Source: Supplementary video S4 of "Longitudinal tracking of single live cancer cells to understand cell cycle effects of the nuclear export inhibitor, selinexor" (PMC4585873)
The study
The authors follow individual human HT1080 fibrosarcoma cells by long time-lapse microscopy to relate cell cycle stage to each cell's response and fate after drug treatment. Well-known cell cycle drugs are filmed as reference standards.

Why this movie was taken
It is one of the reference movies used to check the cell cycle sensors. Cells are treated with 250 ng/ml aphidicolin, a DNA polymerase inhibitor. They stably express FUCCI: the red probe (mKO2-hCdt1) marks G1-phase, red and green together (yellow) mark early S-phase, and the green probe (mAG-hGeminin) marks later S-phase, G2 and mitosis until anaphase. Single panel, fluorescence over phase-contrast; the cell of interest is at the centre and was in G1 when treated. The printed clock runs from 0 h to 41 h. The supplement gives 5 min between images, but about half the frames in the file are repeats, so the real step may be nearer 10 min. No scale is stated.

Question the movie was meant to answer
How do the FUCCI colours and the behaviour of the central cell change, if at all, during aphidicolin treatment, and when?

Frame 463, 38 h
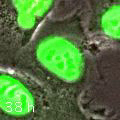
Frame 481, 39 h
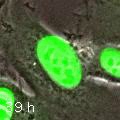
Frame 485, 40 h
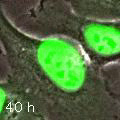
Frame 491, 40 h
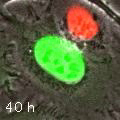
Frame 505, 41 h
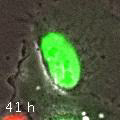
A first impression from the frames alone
Compact Cdt1-only nuclei appear after 40 h of aphidicolin. Frames: after many hours in which nearly all readable neighbours were geminin-only, a small nucleus with strong mKO2-hCdt1 and no clear geminin arrives at 40 h. A second Cdt1-only nucleus follows, and a nucleus holding both probes passes at the edge. The Cdt1 signal looks much stronger than the central cell's own G1 signal. Inference: these cells may never have left G1, may have divided despite the drug, or may have reactivated APC/C-Cdh1 without mitosis. The first nucleus has about half the central nucleus's area, which is easier to fit with a divided or never-entered cell. The response is therefore not uniform, and late escape from the block is possible.

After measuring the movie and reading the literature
A few G1-coloured cells remain in aphidicolin
At about 40 hours of a DNA-replication block two or three of roughly nine neighbouring cells show only the red G1 marker, which fits the small G1 minority the paper already plots, and the movie cannot show how they became red.

What is not tested comes first: nobody can follow these cells backward or read their DNA content from a cropped, colour-merged movie, so how they became red is unknown.

The movie follows one fibrosarcoma cell that goes from G1 into a geminin-positive arrest under aphidicolin and enlarges its nucleus over 42 h. The finding concerns neighbours in the last 100 minutes, and the observation holds. After 36 h, 2-3 of about 9 neighbour passages are red-only and one is double-positive. The one whole red nucleus has half the central nucleus's area (1076 against 2129 px) and no green above the level of the central cell in true G1 (green minus blue 6-9 against 7; double-positive nuclei 138-156).

Two features that made it look special do not survive. The red is not unusually strong: a neighbour at 0 h has red excess 170 against 175 late, both partly clipped; the central cell is merely dim. The size is not special: green-only neighbours measure 898 px at 29 h and up to 1085 px at 39-40 h.

One count favours the first reader. None of 14 passages at 18-36 h is red, then 2-3 of 9 are. This is a hint of a late rise, but passages are not independent cells, one red is a fragment, the cut was chosen after the fact, and the window is small and moving. No cell changes colour in view.

Three histories fit: G1 cells that never entered S phase, daughters of a division, or cells that lost geminin without mitosis. In one cell held in G1 by PD0332991, red rises about sevenfold over 50 h with little change in size (S2). In another, green turns to red and the nucleus ends much larger (S3). The compact nucleus here leans away from reversion, on weak grounds. I put reversion at about one in four.

The source largely covers this. The text says treated G1 cells remain 'only green', yet Supplementary Fig S1c plots about 8% red at 24 h and 13% at 48 h, with about 10% yellow, and in Fig 5e 24 tracked cells spend about 15% of their time in G1. Two or three of nine is compatible with 13%. The rise from 24 to 48 h is too small, with just over 50 cells scored, to prove late escape.

The more interesting mechanism is already shown: aphidicolin drives geminin loss without mitosis in nearly 80% of U2OS cells by 72 h, and in RPE1 (PMC7619399). A non-uniform response is real and already plotted; late escape is neither shown nor excluded.

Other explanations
1. Late reversion green to red without mitosis (APC/C-Cdh1 reactivation), about 25%. For: shown for aphidicolin in p53-competent U2OS and RPE1 (PMC7619399); S3 shows an HT1080 cell reverting under PD0332991 at about 18-24 h; no red passages at 18-36 h, then red. Against: no reversion seen in view; the S3 reverting nucleus became large (1761 px at start, about 2090 green at 18 h, about 3100 after) while the red nucleus here is compact. That is one cell, another drug, another movie.
2. Never entered S phase, about 30%. For: under PD0332991 red excess rose from 28 to 207 over about 50 h in S2, so long G1 gives bright red. Against: 0 h cells are as red, so brightness does not prove long G1; the paper says essentially all G1 cells progress; none is red at 18-36 h here.
3. Division, then G1, about 35%. For: compact nucleus; cells in G2 at treatment can divide. Against: green neighbours are equally compact (898 px whole; up to 1085 px); no mitosis recognised in sampled frames, a weak negative.
4. Overlay, bleed-through or display scaling, below 5%. Saturation limits intensity ratios, but hue is real (green minus blue 6-9 against 138-156).
5. Dying cell with condensed nucleus, about 5%: dark granules near nucleus 1, but no rounding during about 1 h in view.

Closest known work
Nearest for mechanism: PMC7619399 (opened in passages): aphidicolin in FUCCI U2OS and RPE1 gives geminin loss and a Cdt1-positive G1 state without mitosis, nearly 80% of U2OS cells by 72 h, needing Cdh1, with p53 essential for bypass under replication stress. Differs: other cell lines, direct tracking and DNA content. What would be left as new is only the cell line, HT1080, and that is not shown here.
Nearest for the observation: PMC4585873 (source, opened): same cells, drug and dose; plots the G1 minority at 48 h but does not trace it.
PMC12316910 (opened in passages): p53/p21-dependent collapse of G2 to a tetraploid G1-like state after NCS in RPE1; different trigger. PMC3277280 (opened in passages): green-to-red without division under etoposide or a Cdk4 inhibitor in NMuMG, with large red tetraploid nuclei after etoposide. PMC8922273 (opened in passages): low-dose aphidicolin adds to withdrawals after palbociclib release in RPE1-FUCCI. PMC5364389 (abstract only): S-phase damage gives p21-driven G1 arrest in daughters.

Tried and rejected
Nuclear size as a ploidy test: compact green neighbours (898 px whole, up to 1085 px) remove its power. Red brightness as a measure of time in G1: 0 h neighbours are equally red and values clip. Linking late red cells to the red neighbour of frames 67-131: no continuous track, and no red object at 15-39 h. '40 h' as onset: it is the entry of cells into view, not a colour change. The rise from 0 of 14 to 2-3 of 9 passages: kept as a hint, rejected as proof (non-independent, chosen after the fact). Mitosis among neighbours: none recognised in every third frame of 200-485, but passages are too brief for this to count as absence. S5 late red hits: debris, not nuclei.

